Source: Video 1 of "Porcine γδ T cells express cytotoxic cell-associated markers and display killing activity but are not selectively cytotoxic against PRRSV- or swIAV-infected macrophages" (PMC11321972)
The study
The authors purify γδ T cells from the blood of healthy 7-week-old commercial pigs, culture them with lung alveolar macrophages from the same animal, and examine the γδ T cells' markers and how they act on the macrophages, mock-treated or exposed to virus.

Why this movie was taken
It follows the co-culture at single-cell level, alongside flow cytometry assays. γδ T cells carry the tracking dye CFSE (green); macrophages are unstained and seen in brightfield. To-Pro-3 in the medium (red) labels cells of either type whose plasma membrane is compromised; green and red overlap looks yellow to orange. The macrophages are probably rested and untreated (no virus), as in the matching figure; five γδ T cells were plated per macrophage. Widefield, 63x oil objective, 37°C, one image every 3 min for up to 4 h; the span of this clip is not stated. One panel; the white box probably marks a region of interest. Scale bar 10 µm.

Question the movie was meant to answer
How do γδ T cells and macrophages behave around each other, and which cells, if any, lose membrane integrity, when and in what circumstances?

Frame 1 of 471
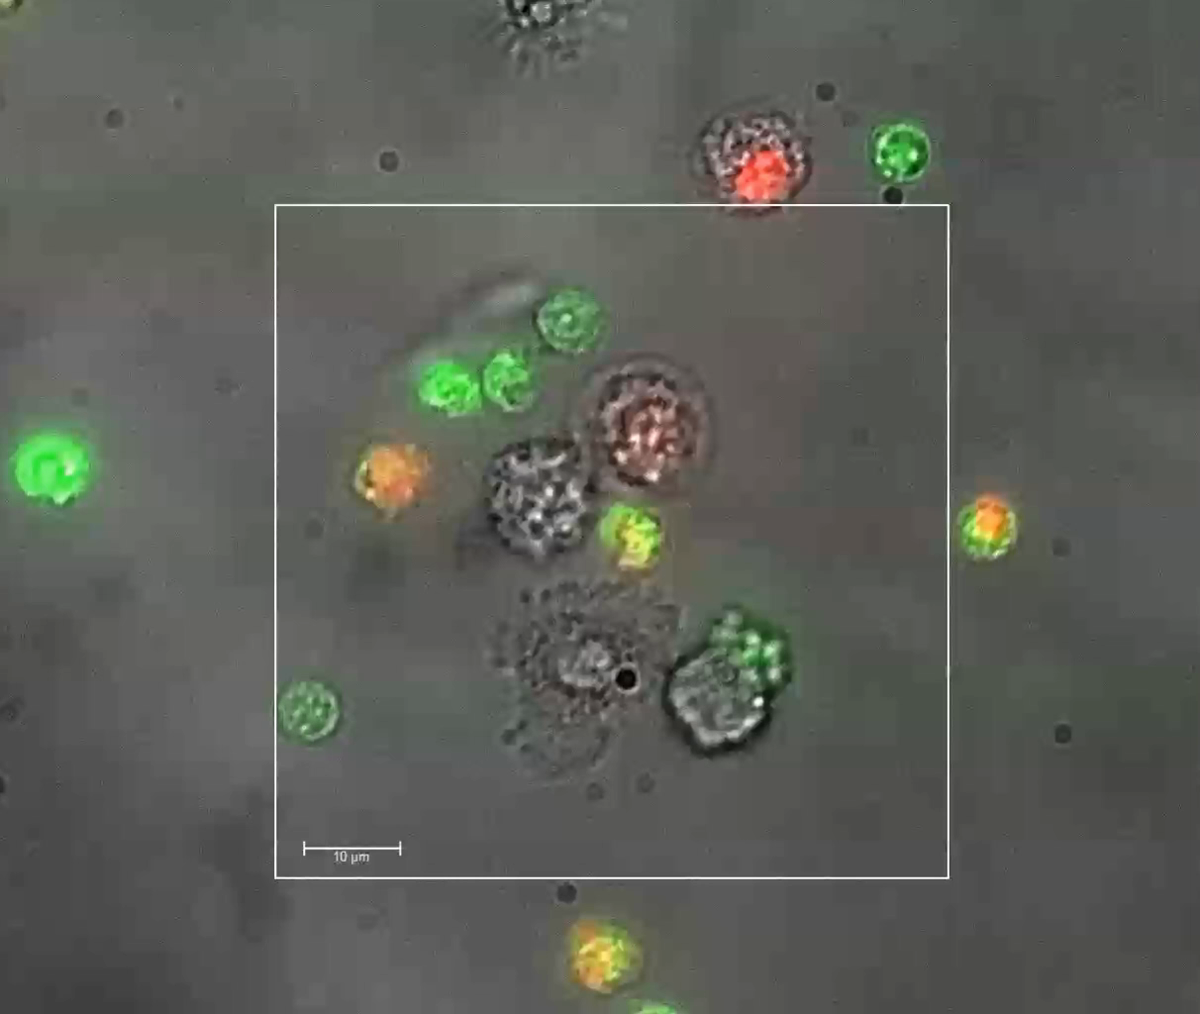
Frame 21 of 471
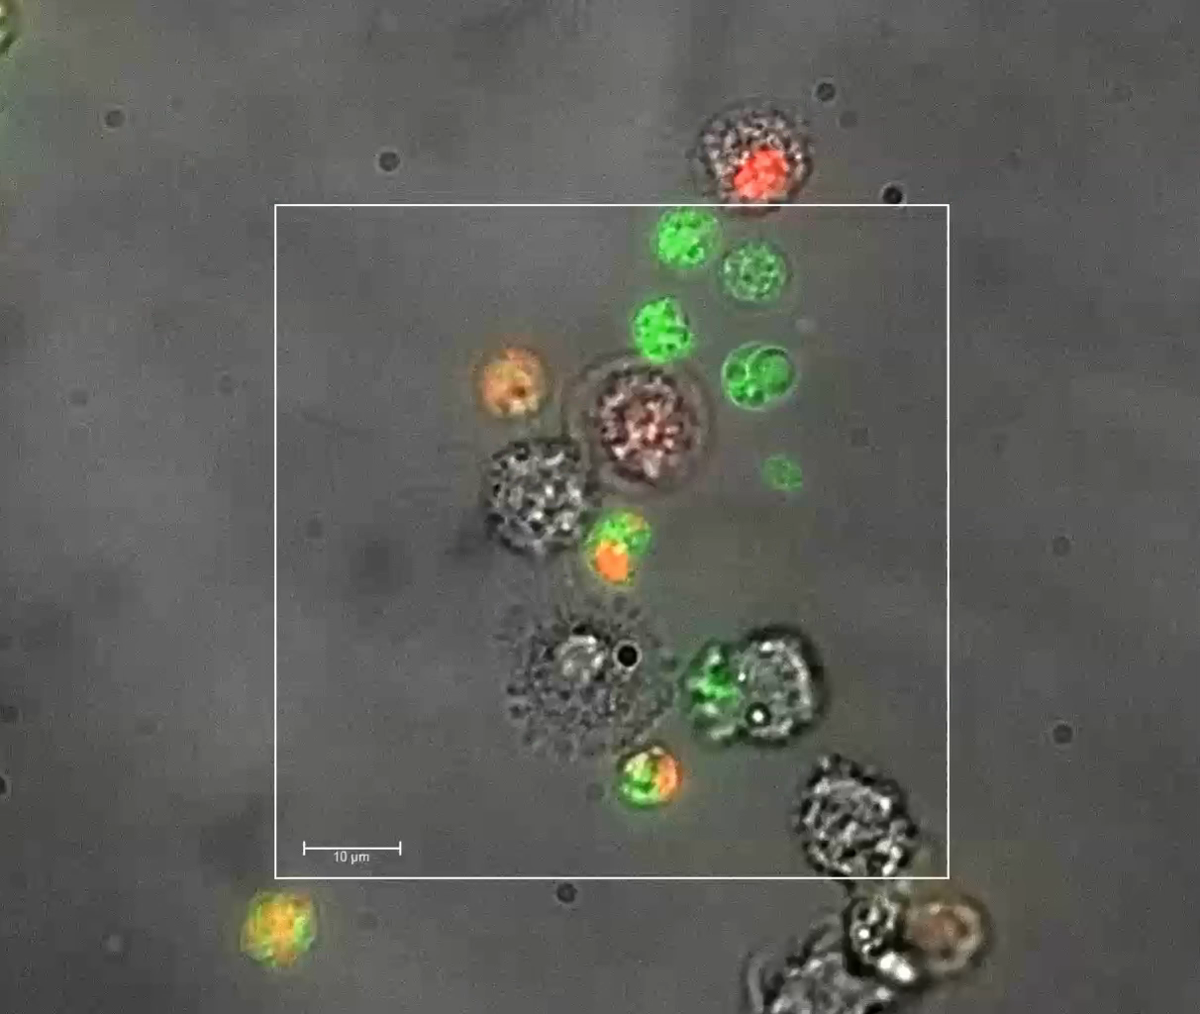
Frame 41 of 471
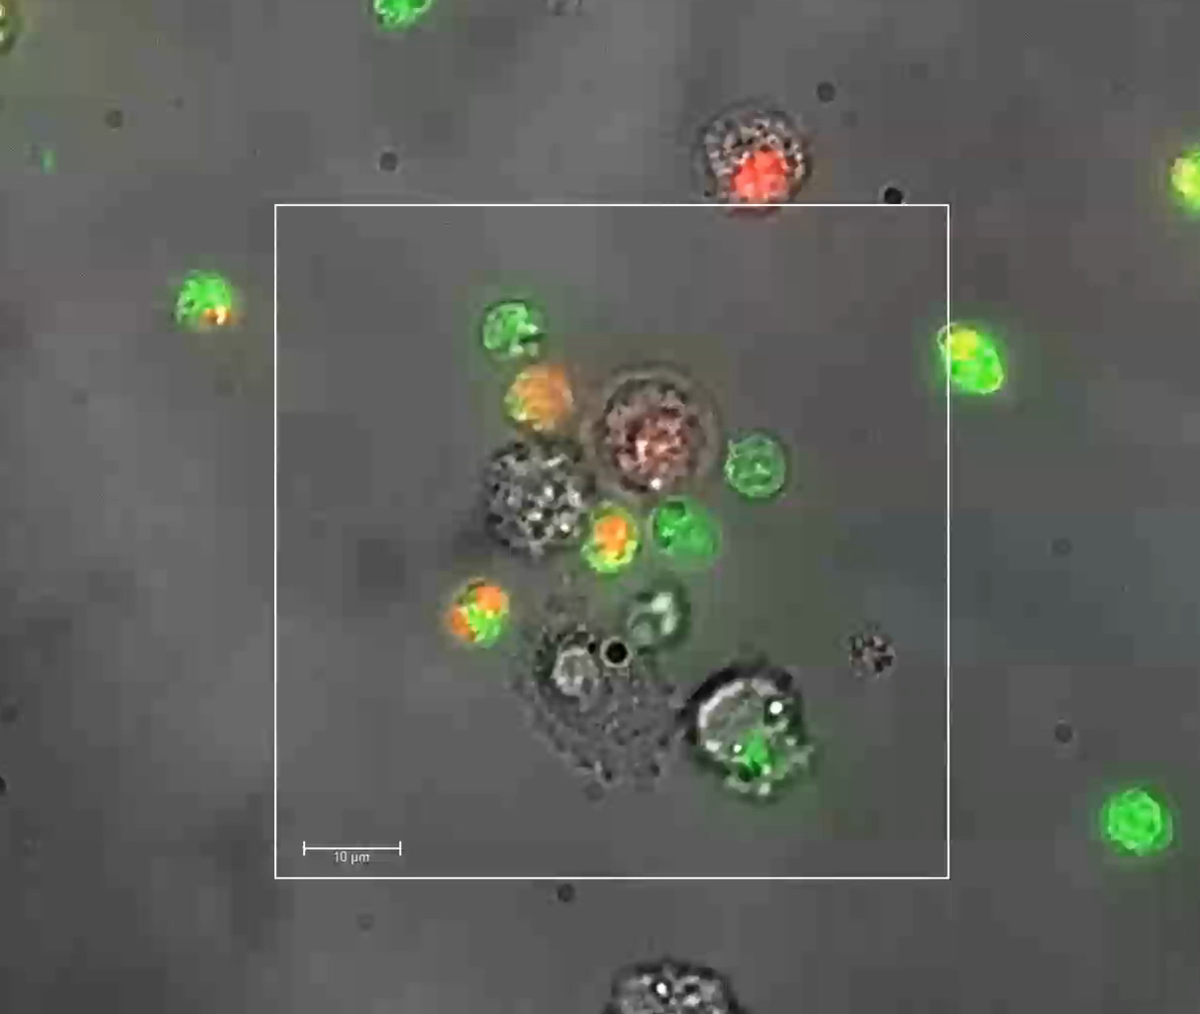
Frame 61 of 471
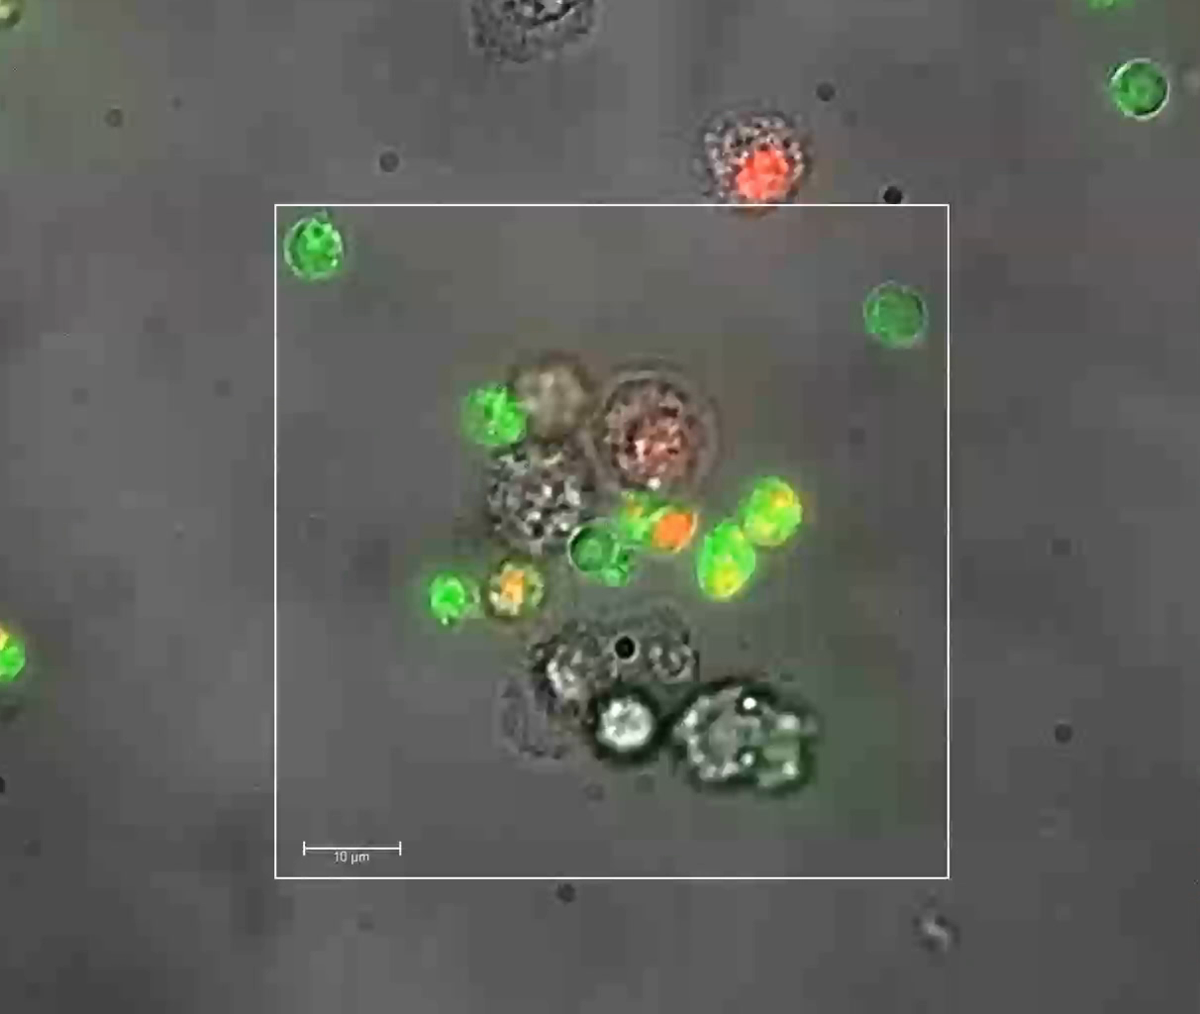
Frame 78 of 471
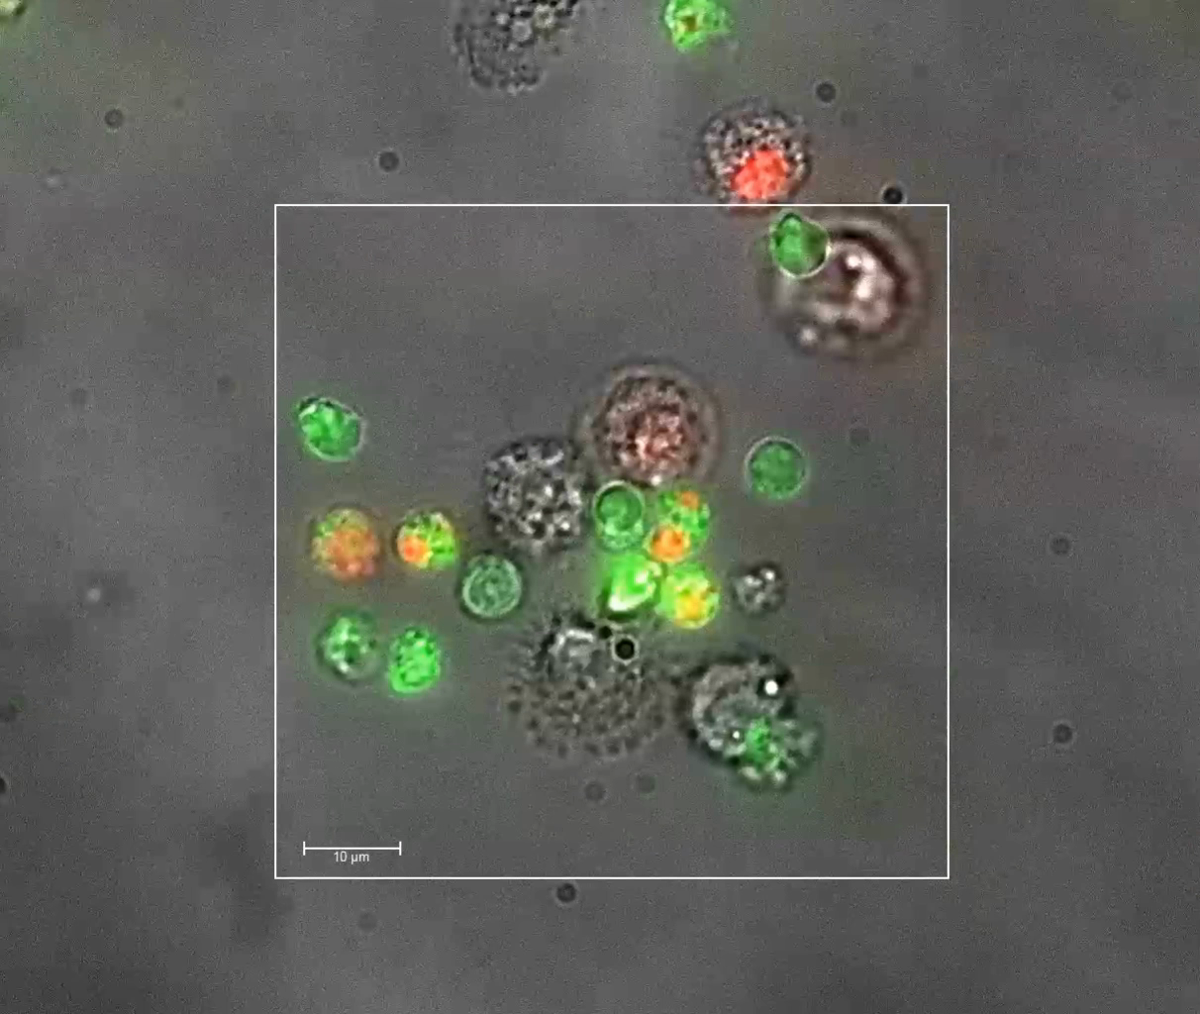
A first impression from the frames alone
The macrophage that dies had been beside an already compromised macrophage from the start. Seen: the only tracked macrophage that newly admits dye is also the one lying against a faintly To-Pro-3-positive macrophage since frame 1. Its first bleb stands out on the flank toward that neighbour, close to the T cells in the gap. The spread and lower-right macrophages lie farther away and stay dye-free. Inference: the movie confounds T cell contact with proximity to a damaged macrophage. Factors released by the neighbour, shared handling damage or macrophage-to-macrophage contact could have primed this death.

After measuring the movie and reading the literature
The dying macrophage already touched a dead neighbour
In one field, the single lung macrophage of three followed that lost its membrane barrier was already touching a dead macrophage in the first image as well as being visited by γδ T cells, so this movie alone cannot say which, if either, caused its death.

This is one death in one field from one pig, with no other movie. The tests that would show cause, many fields scored for dead neighbours and T-cell-free imaging, cannot be run here.

Three dye-excluding macrophages can be followed; one admits To-Pro-3. The film is 48 exposures three minutes apart. The left cell is at background to 36 min, rises faintly at 39-45 min and clearly at 48 min, the paper's 'Kill' panel. The survivors show no step in any exposure.

The first reader is right that the victim, and only the victim of the three, touched a dead macrophage from the start. That neighbour is dye-positive in all 48 exposures without change. Contact is with its clear swollen halo; dense bodies are 2.5-3 µm apart. With three cells, this coincidence has a one-in-three chance.

The bleb argument fails. Two protrusions appear at 36-39 min, one toward the dead neighbour, one beside a T cell, and the later balloon fills the space between. The reader missed that the T cell in the gap at 3-18 min was dye-positive too.

T cells were near the victim's rim in 15 of 16 exposures before dye entry. That does not prove their role: the survivors had green near the rim in 12 and 13 of the same 16 exposures, and 35 and 30 of all 48, the latter inflated by debris. So the movie isolates neither cause.

The paper's bulk assays favour T cells in general: killing is near zero across a transwell and falls under EGTA, while EGTA does not alter macrophage-only death. But at ratios near the 5:1 imaged, killing is about 4-8% against about 1-6% death of macrophages alone, so spontaneous death is a serious rival for any single cell. Macrophage-only wells contain few dead cells and test neighbour effects weakly. I put T-cell lysis at about 50%, independent stress death 30%, a joint effect 11%, the neighbour alone 6%.

The authors call the imaging inconclusive for contact dependence and invoke handling stress, but in the text read do not mention the dead neighbour visible in every panel of Fig. 4 and Supplementary Fig. 9. Contact spread of death is established for ferroptosis; nothing here identifies it. What is seen is a real confound in a representative example. Priming is untested. Scoring neighbours across the 50-60 imaged positions would decide.

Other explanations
1. Death from isolation, freeze-thaw or handling, independent of both neighbours: about 30%. For: macrophage-alone death about 1-6%, comparable to killing at low ratio; other dye-positive macrophages already present; authors say handling likely stressed the cells. Against: T cells at the blebbing flank, but survivors have T cells nearby too.
2. Joint effect, a dead macrophage or the dye-positive T cell sensitising the victim to T cells: about 11%. For: 1 of 3 cells had a dead macrophage in contact and it is the one that died; one bulge faced it. Against: 1/3 chance coincidence; no change in the neighbour before death; no test possible here.
3. Dead neighbour alone: about 6%. For: contact from frame 1; contact-dependent spread exists in ferroptosis. Against: low macrophage-alone death, though with so few dead cells those wells hold few live-dead contacts, so this is weak evidence. The spread macrophage survived over 90 min after the second death, but about 21-27 µm away and not touching, so it tests diffusible factors weakly and contact not at all.
4. Artefact: about 3%. Dye step survives centre shifts, is sustained, and the reference dead cell stays at 69-77.

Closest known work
Nearest opened: PMC11947162 (passages). Ferroptosis spreads to directly adjacent cells through membrane contact. Same: a cell beside a dead contacting cell dies. Differs: induced, replicated and quantified, HeLa-type system, no lymphocytes; ferroptosis is not shown here.
PMC5319838 (passages): macrophages die after internalising dead Mtb-infected macrophages. Differs: bacteria and uptake, neither seen here.
PMC8410835 (passages): sublethal CTL hits add up. Differs: CD8 T cells and tumour targets.
PMC11639682 (abstract only): ferroptotic trigger waves.
Left as new: only the unremarked fact that this paper's representative killing event has a dead macrophage in contact. No listed paper tests that confound in γδ T-cell killing, in a limited search of titles and abstracts.

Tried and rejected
First red measurement was off-centre and weakened the rise; redone with moving centres and with 10 px shifts. Bleb direction as a discriminator: failed, two protrusions. Change in the dead neighbour's dye before the death: none. Victim against survivors on T-cell rim proximity: 15 of 16 pre-entry exposures against 12 of 16 and 13 of 16 over the same period, too similar to separate them, with hand-placed, partly interpolated centres, different ring sizes and green debris on one survivor. Other touching live-dead macrophage pairs: none usable; dead passers-by near the lower-right cell were brief and apart. My earlier statement that macrophage-only wells argue clearly against a neighbour effect is narrowed: few dead cells there means few such contacts.

